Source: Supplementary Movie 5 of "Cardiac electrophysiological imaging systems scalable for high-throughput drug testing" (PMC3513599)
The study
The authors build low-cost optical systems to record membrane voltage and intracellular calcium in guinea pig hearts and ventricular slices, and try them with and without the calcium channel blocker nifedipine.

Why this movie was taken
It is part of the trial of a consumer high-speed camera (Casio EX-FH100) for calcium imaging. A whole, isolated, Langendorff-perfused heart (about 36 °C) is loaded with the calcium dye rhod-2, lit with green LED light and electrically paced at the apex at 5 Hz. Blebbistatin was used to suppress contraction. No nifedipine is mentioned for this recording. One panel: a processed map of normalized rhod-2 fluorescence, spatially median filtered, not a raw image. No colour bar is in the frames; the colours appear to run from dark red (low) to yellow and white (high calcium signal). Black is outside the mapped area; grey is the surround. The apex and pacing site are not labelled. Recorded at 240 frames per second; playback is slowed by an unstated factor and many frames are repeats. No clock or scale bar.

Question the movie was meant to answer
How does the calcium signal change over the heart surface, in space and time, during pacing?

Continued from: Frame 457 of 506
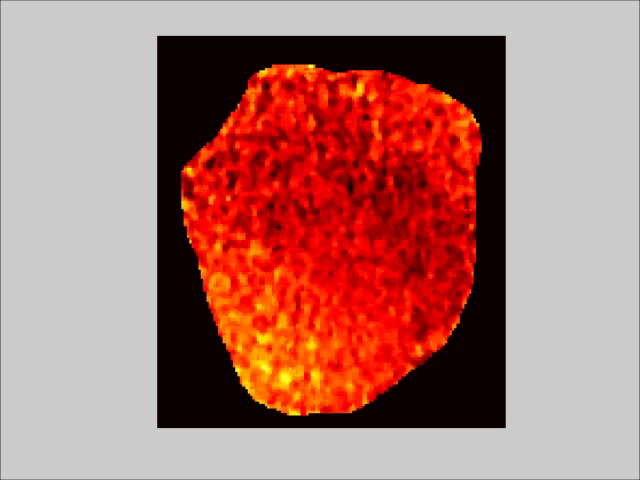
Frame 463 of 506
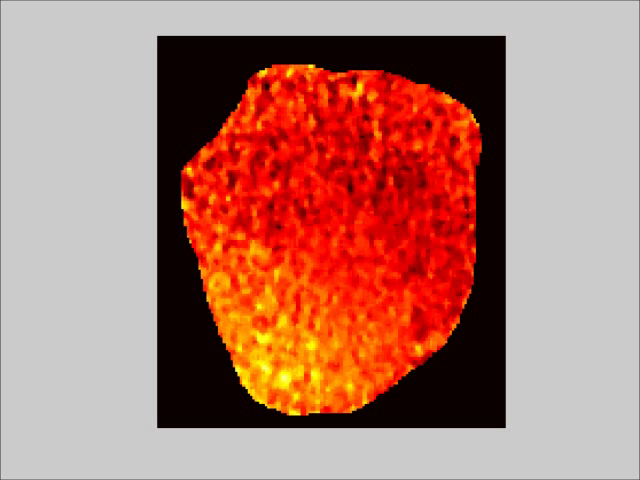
The paced beat is reaching the base: myocytes through the upper mid-body and toward the broad end are starting to release calcium, while those at the leading flank and tip are still filling. Rhod-2 signal rises in a single step, probably one 4 ms camera interval. It gains clearly at the narrow end and through the mid-body, and more weakly toward the base. The ventricle beside the late flank also lifts from its low level but stays behind.

By the earlier timing, this spread has taken roughly 15 to 30 ms since onset, plausible for action potential conduction across a guinea pig ventricle. Its width probably reflects slow calcium accumulation and scattered light as well as conduction.

The suspected atrial patch barely changes. At this stage of the previous beat it stood out as lower than the brightening ventricle; now, late in its own recovery, it sits slightly above its neighbours. The same ventricular phase thus meets a different patch phase, further evidence against one-to-one coupling.

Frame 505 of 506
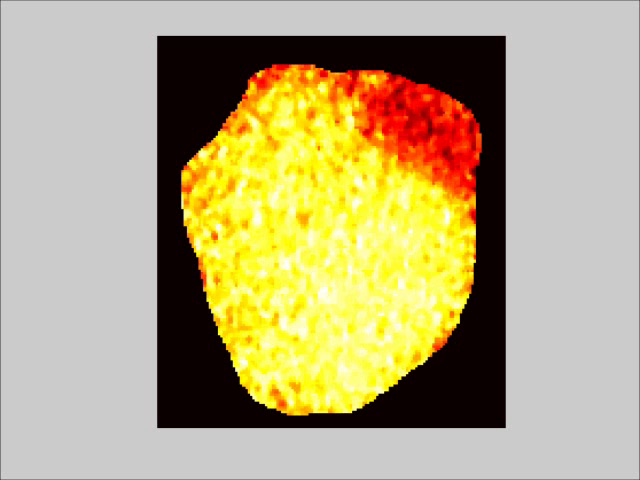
The ventricle completes its upstroke, as the last-recruited myocytes release calcium and bring the base and late flank to their peak. Rhod-2 signal climbs steeply through the mid-body, then the broad end, and slows as SERCA and sodium-calcium exchange probably begin to match release. The leading flank levels off first, while the late flank overtakes it, so that flank is late rather than weakly responsive. This repeats the previous beat closely.

The suspected atrial patch remains low behind its re-sharpened border, with no answering release. Two paced cycles ago it was high at a similar ventricular stage, so regular retrograde conduction of every second beat, which should have made it high again, is excluded. Its successive peaks lie at least about 300 ms apart by the earlier timing, a plausible sinus interval for an isolated guinea pig heart. In the longer unprocessed recording of this paced heart, the same shoulder fires regularly about every 318 ms against 200 ms for the ventricle, at ever-changing delays. Independent atrial rhythm with AV dissociation is therefore the likeliest reading.

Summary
In this heart, each stimulus probably sends an action potential through gap junctions. L-type calcium entry then triggers sarcoplasmic reticulum release in each myocyte, and SERCA and sodium-calcium exchange clear it. Rhod-2 reports the resulting calcium transient.

The movie covers about two paced cycles. Ventricular beats start about 240 movie frames apart; if that is 200 ms, one frame is roughly 0.8 ms. The first beat is already rising in frame 1, peaks around frame 30, is declining by frame 67 and reaches late recovery by frame 183. Release restarts at the narrow end, probably the apex, by frame 203 (about 170 ms), reaches the base around frame 223, peaks around frame 270 (225 ms) and has turned toward recovery by frame 287. The ventricle recovers until about frame 423 (350 ms), begins again by frame 443 and is high in frame 505 (420 ms).

A shoulder patch, probably atrial, keeps separate time: high in frame 1, low at frame 287, rising by frame 351, peaking around frame 373 and low again by frame 505.

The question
The movie answers it largely. Ventricular calcium rises first along one flank and the tip of the narrow end, then in the mid-body, and last at the base and opposite flank (frames 203–287, repeated in 443–505), with half-rise spread over about 17 ms. The upstroke is fast and the decline slower and smoother (67–183 and 287–423). Recovery follows activation order: half-rise to half-recovery takes a similar 95–108 ms everywhere. The probable atrial patch is out of step, clearly in frames 287, 351 and 505.

The movie does not give absolute calcium, because the signal is normalized. The pacing site is unmarked, one surface hides transmural spread, and steps of about 4 ms with filtering blur the front; upstrokes are steeper in the unprocessed recording of this heart.

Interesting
First, the shoulder patch cycles independently of the ventricle. In the unprocessed recording it fires regularly every 318 ms or so against 200 ms for the ventricle, at delays after ventricular upstroke varying from about 10 to 170 ms. A matching basal shoulder fires about 60 ms before the ventricle in the study's sinus-rhythm recording. This is most likely atrium in its own rhythm with AV dissociation; confidence is high for independence, fairly high for atrium. An atrial electrogram, atrial pacing or sinus node removal would test it.

Second, ventricle beside the late flank activates late yet becomes among the lowest areas before the next beat (frames 183 and 423). Faster recovery does not explain this, because its half-recovery is late too. Low troughs coincide with tissue that is bright in the unprocessed recording, so normalization is the likelier cause. Confidence is moderate; repeating the map without per-pixel normalization would test it.

Third, a spot at the basal margin brightens and dims without a consistent relation to the ventricular beat. Separately timed basal tissue is possible, but residual edge motion is likelier. Confidence is low; motion tracking, ratiometric dye or more blebbistatin would help.

